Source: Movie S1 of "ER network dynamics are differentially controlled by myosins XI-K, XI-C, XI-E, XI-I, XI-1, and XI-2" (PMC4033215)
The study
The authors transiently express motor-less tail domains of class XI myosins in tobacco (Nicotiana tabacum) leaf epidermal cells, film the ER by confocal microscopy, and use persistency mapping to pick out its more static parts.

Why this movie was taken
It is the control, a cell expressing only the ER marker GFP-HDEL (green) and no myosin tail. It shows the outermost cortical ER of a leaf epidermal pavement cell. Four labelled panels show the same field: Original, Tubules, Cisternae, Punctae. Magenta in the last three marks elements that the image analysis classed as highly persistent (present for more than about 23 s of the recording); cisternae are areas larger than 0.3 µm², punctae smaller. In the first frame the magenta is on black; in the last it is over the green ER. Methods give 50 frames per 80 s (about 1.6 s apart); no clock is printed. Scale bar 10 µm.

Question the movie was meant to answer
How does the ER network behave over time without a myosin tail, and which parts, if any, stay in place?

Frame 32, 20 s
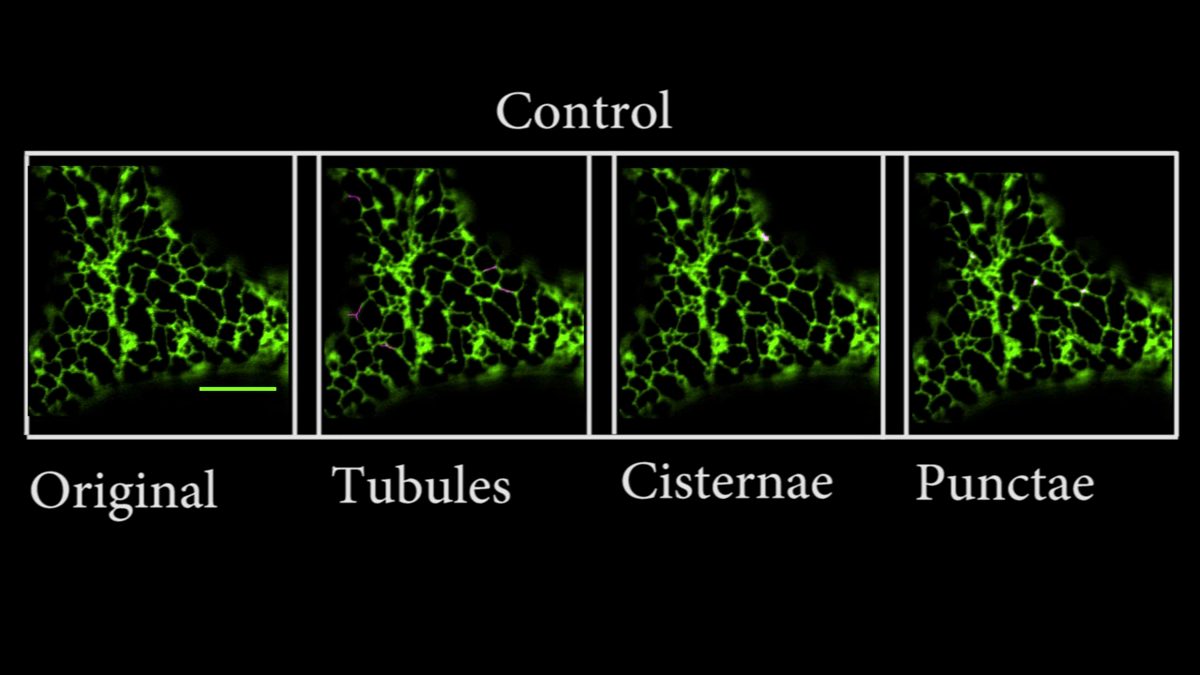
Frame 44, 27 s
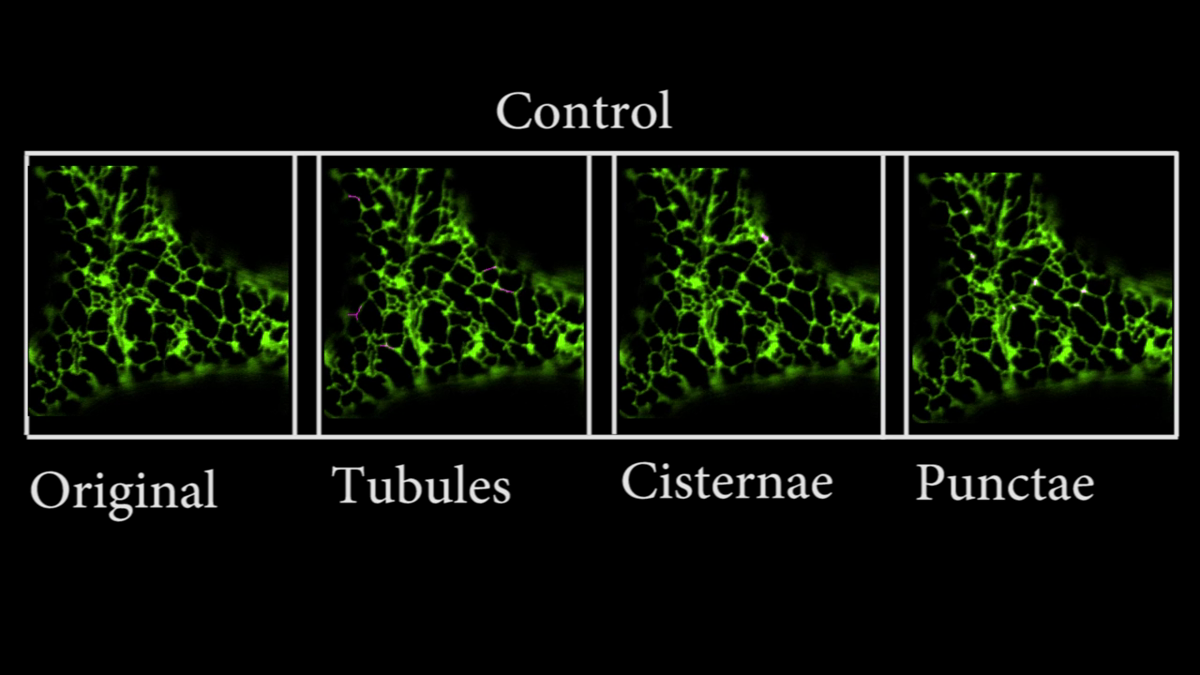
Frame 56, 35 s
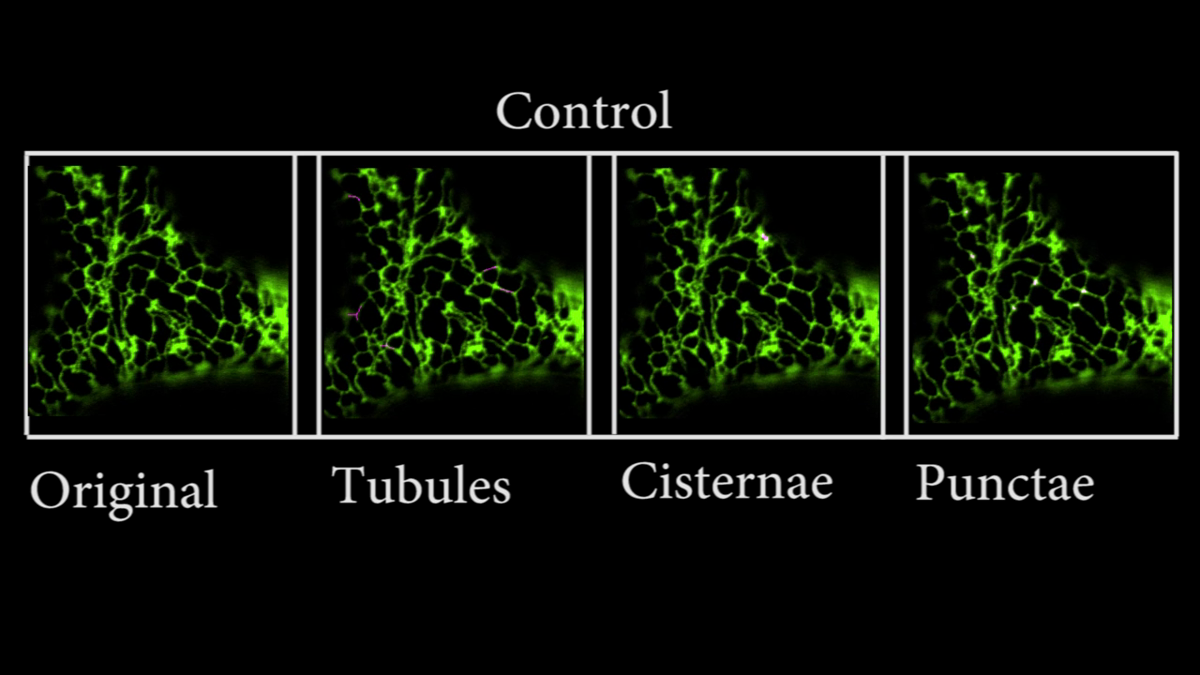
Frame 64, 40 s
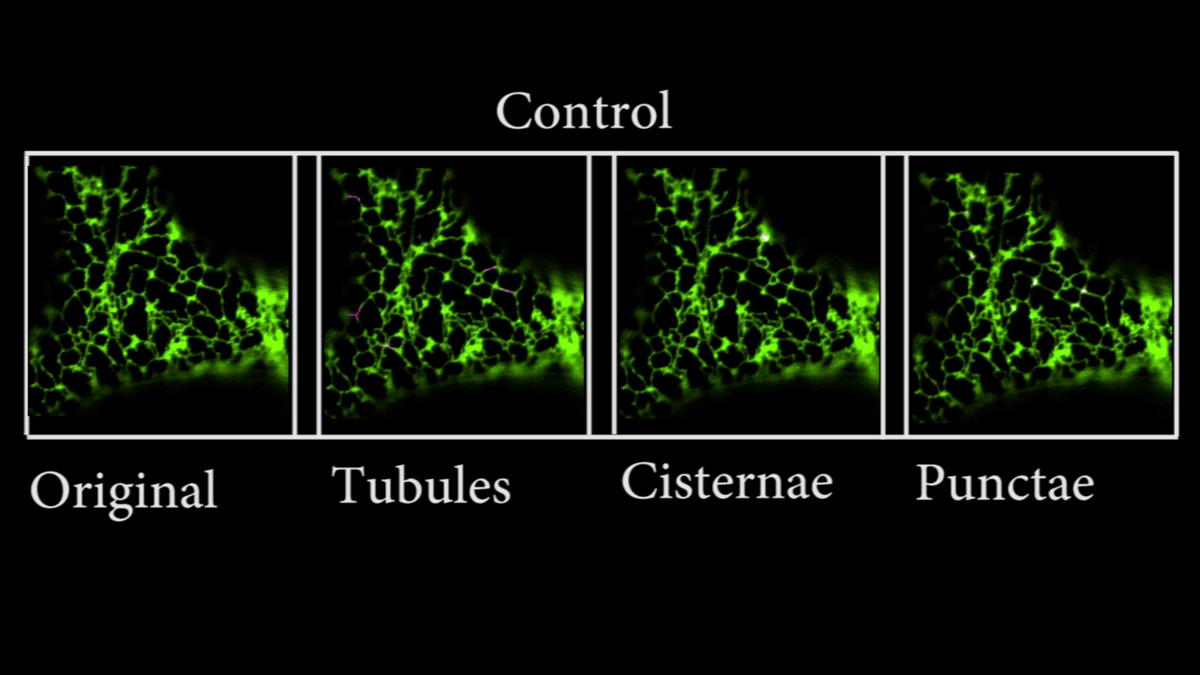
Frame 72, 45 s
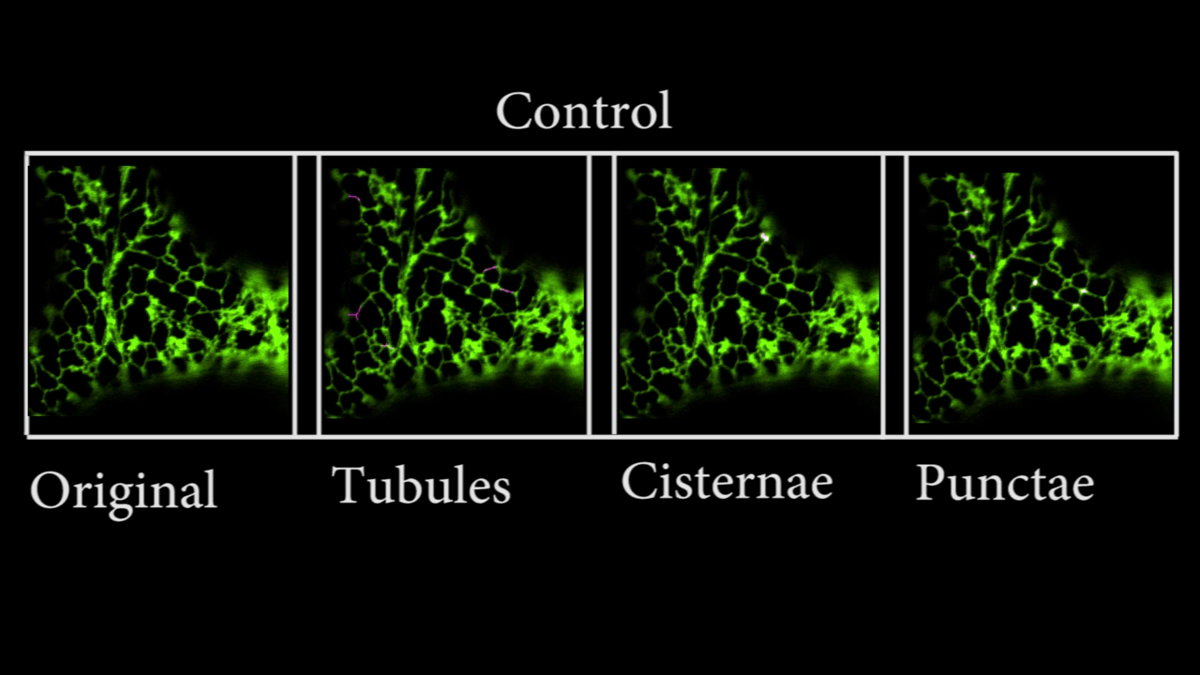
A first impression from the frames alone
A patch of filled ER keeps re-forming at one fixed site while its membrane changes. Seen: a bright filled or lacy patch sits at nearly the same place, within about 1-2 µm by eye, in almost every image from the first to about 77 s. It is a small patch, then a star (49 s), lacy (54 s), compact and smooth (61-73 s), then splits or shifts slightly. Dense ER streams past it at 52-56 s without moving the site. The notes treated the star patch as short-lived, and the map gives it no cisterna mark, so the shape is transient while the place persists. Inference: a site-bound organiser, such as a contact site, an actin-bundle crossing or an immobile organelle, may repeatedly collect ER without holding any one membrane element. A per-pixel persistency test could miss this.

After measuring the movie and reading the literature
One ER patch loosely stays as it reshapes
In one plant cell, a filled patch of endoplasmic reticulum stayed loosely in place, within about 1.5 micrometres, for roughly 70 seconds while its shape changed, then split and mostly joined a neighbour; the paper's own figure already shows it, and this movie cannot show that anything anchors it.

The claim is that a patch of filled ER keeps re-forming at one fixed site, held there by an organiser. The tests that would show an organiser (marker co-imaging, photobleaching, more control cells) cannot be run here. The test that could be run gave a mixed answer. When the site was chosen from the first 12 images and scored on the other 37, a bright peak lay within 1.5 um in 78%, ranking 2nd to 5th of 22 candidates depending on threshold. Within 1.0 um it was 32%, ranking 3rd to 10th and close to the median at the lowest threshold. The earlier score of 49 of 49 used a centre picked after viewing the movie. So the patch keeps its place loosely, and this is one patch in one cell.

What is seen is simple. After correcting the clock for the opening still, the patch can be followed for about 70 s. Filled ER is near the site in every image at most settings and in 84% at the strictest. Its texture correlation falls to -0.06 by 32 s, against 0.50 for the cisterna the authors marked as persistent, but the streaming belt loses its pattern similarly (0.08). The patch wanders 1.6-2.1 um, and at about 70-72 s it splits, most of it joining a neighbour while a small blob stays. It is therefore a changing patch that eventually leaves, and not one that repeatedly re-forms at a fixed point.

Several measurements argue against a special mechanism. Optical flow at the site is hardly slower than in the left belt (0.09 against 0.11 um/s). A small hub elsewhere mostly scores as well or better. The patch's brightness tends to lead its surround by about 6 s, so I withdraw the idea that the passing bolus fills it. Ordinary cisternal remodelling at a multi-tubule hub remains the simplest account; anchoring and geometric trapping are untested.

In other movies, one place in XI-A and one in XI-I met matched criteria, both in dense fields, and none did in XI-2, XI-C or XI-1.

The source paper already plots the patch. It is prominent in the uncorrected cisternal map and shrinks to a speck after flow correction, with no cisterna drawn. The tubule maps have no counted tubule there, and the averaged plots do not address it. The nearest published result is cisternae moving over fixed nodes in the same cell type; merging, splitting and reshaping cisternae are also described. What is left is a small example of what the flow correction discards.

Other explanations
(1) Site-bound organiser (membrane contact, actin crossing, immobile organelle): fits rough place-keeping; against it, 0.32 within 1.0 um on hold-out, drift and departure; no marker; about 0.1. (2) Geometric trapping alone, in the corner between tract, belt and margin polygons: fits the wandering; not separable from the best explanation in one field; about 0.1 as sole cause. (3) Different patches passing through by chance: against it, 0.78 within 1.5 um on hold-out and step-to-step overlap; for it, rank only 2-5 of 22 and post-hoc choice; about 0.05. (4) Drift, saturation or repeated frames: drift <=1 px, repeats are regular holds; rejected for position, but saturation hides internal density.

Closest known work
Nearest: PMC6395764 (passages opened; AnalyzER, tobacco GFP-HDEL): nodes remain in place while tubules or cisternae move over them, detected with time filtering and spatial smoothing. Same marker, cell type and idea; differs in that this patch is larger, wanders and leaves. PMC7094074 (opened): remodelling around fixed nodes; cisternae merge, split and reshape; persistency analysis struggles in streams. PMC5216105 (opened): static nodes and cisternae; static regions can change into dynamic ones. PMC4033215 (source, opened): the map with this patch. PMC5100027 (opened): stable SYT1 spots and immotile ER-plasma membrane contacts, a candidate anchor not labelled here. PMC5853952 (opened): persistent cisternae rise on plasmolysis; different question. Left as new: only the description of this one patch and how much of it flow correction removes.

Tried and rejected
The idea that the patch fills from the passing bolus: brightness leads the surround, withdrawn. Fixed at 1 um: failed hold-out. 'Re-forming': no absence except at the strictest filling setting. 'Per-pixel test missed it': rejected, as the uncorrected map shows it. Component tracking: joined the belt at about 40-50 s, so not used for position. Optical flow: site 0.09 um/s, left belt 0.11, tract 0.14, right mass 0.20, polygon nodes 0.04; the site is hardly slower than the left belt, so it gives no evidence of a patch held against flow. Five-frame turnover: 0.45 at the site, 0.45 hub, 0.53 belt; does not separate them. Cannot be run here: co-imaging, photobleaching, a second control cell.

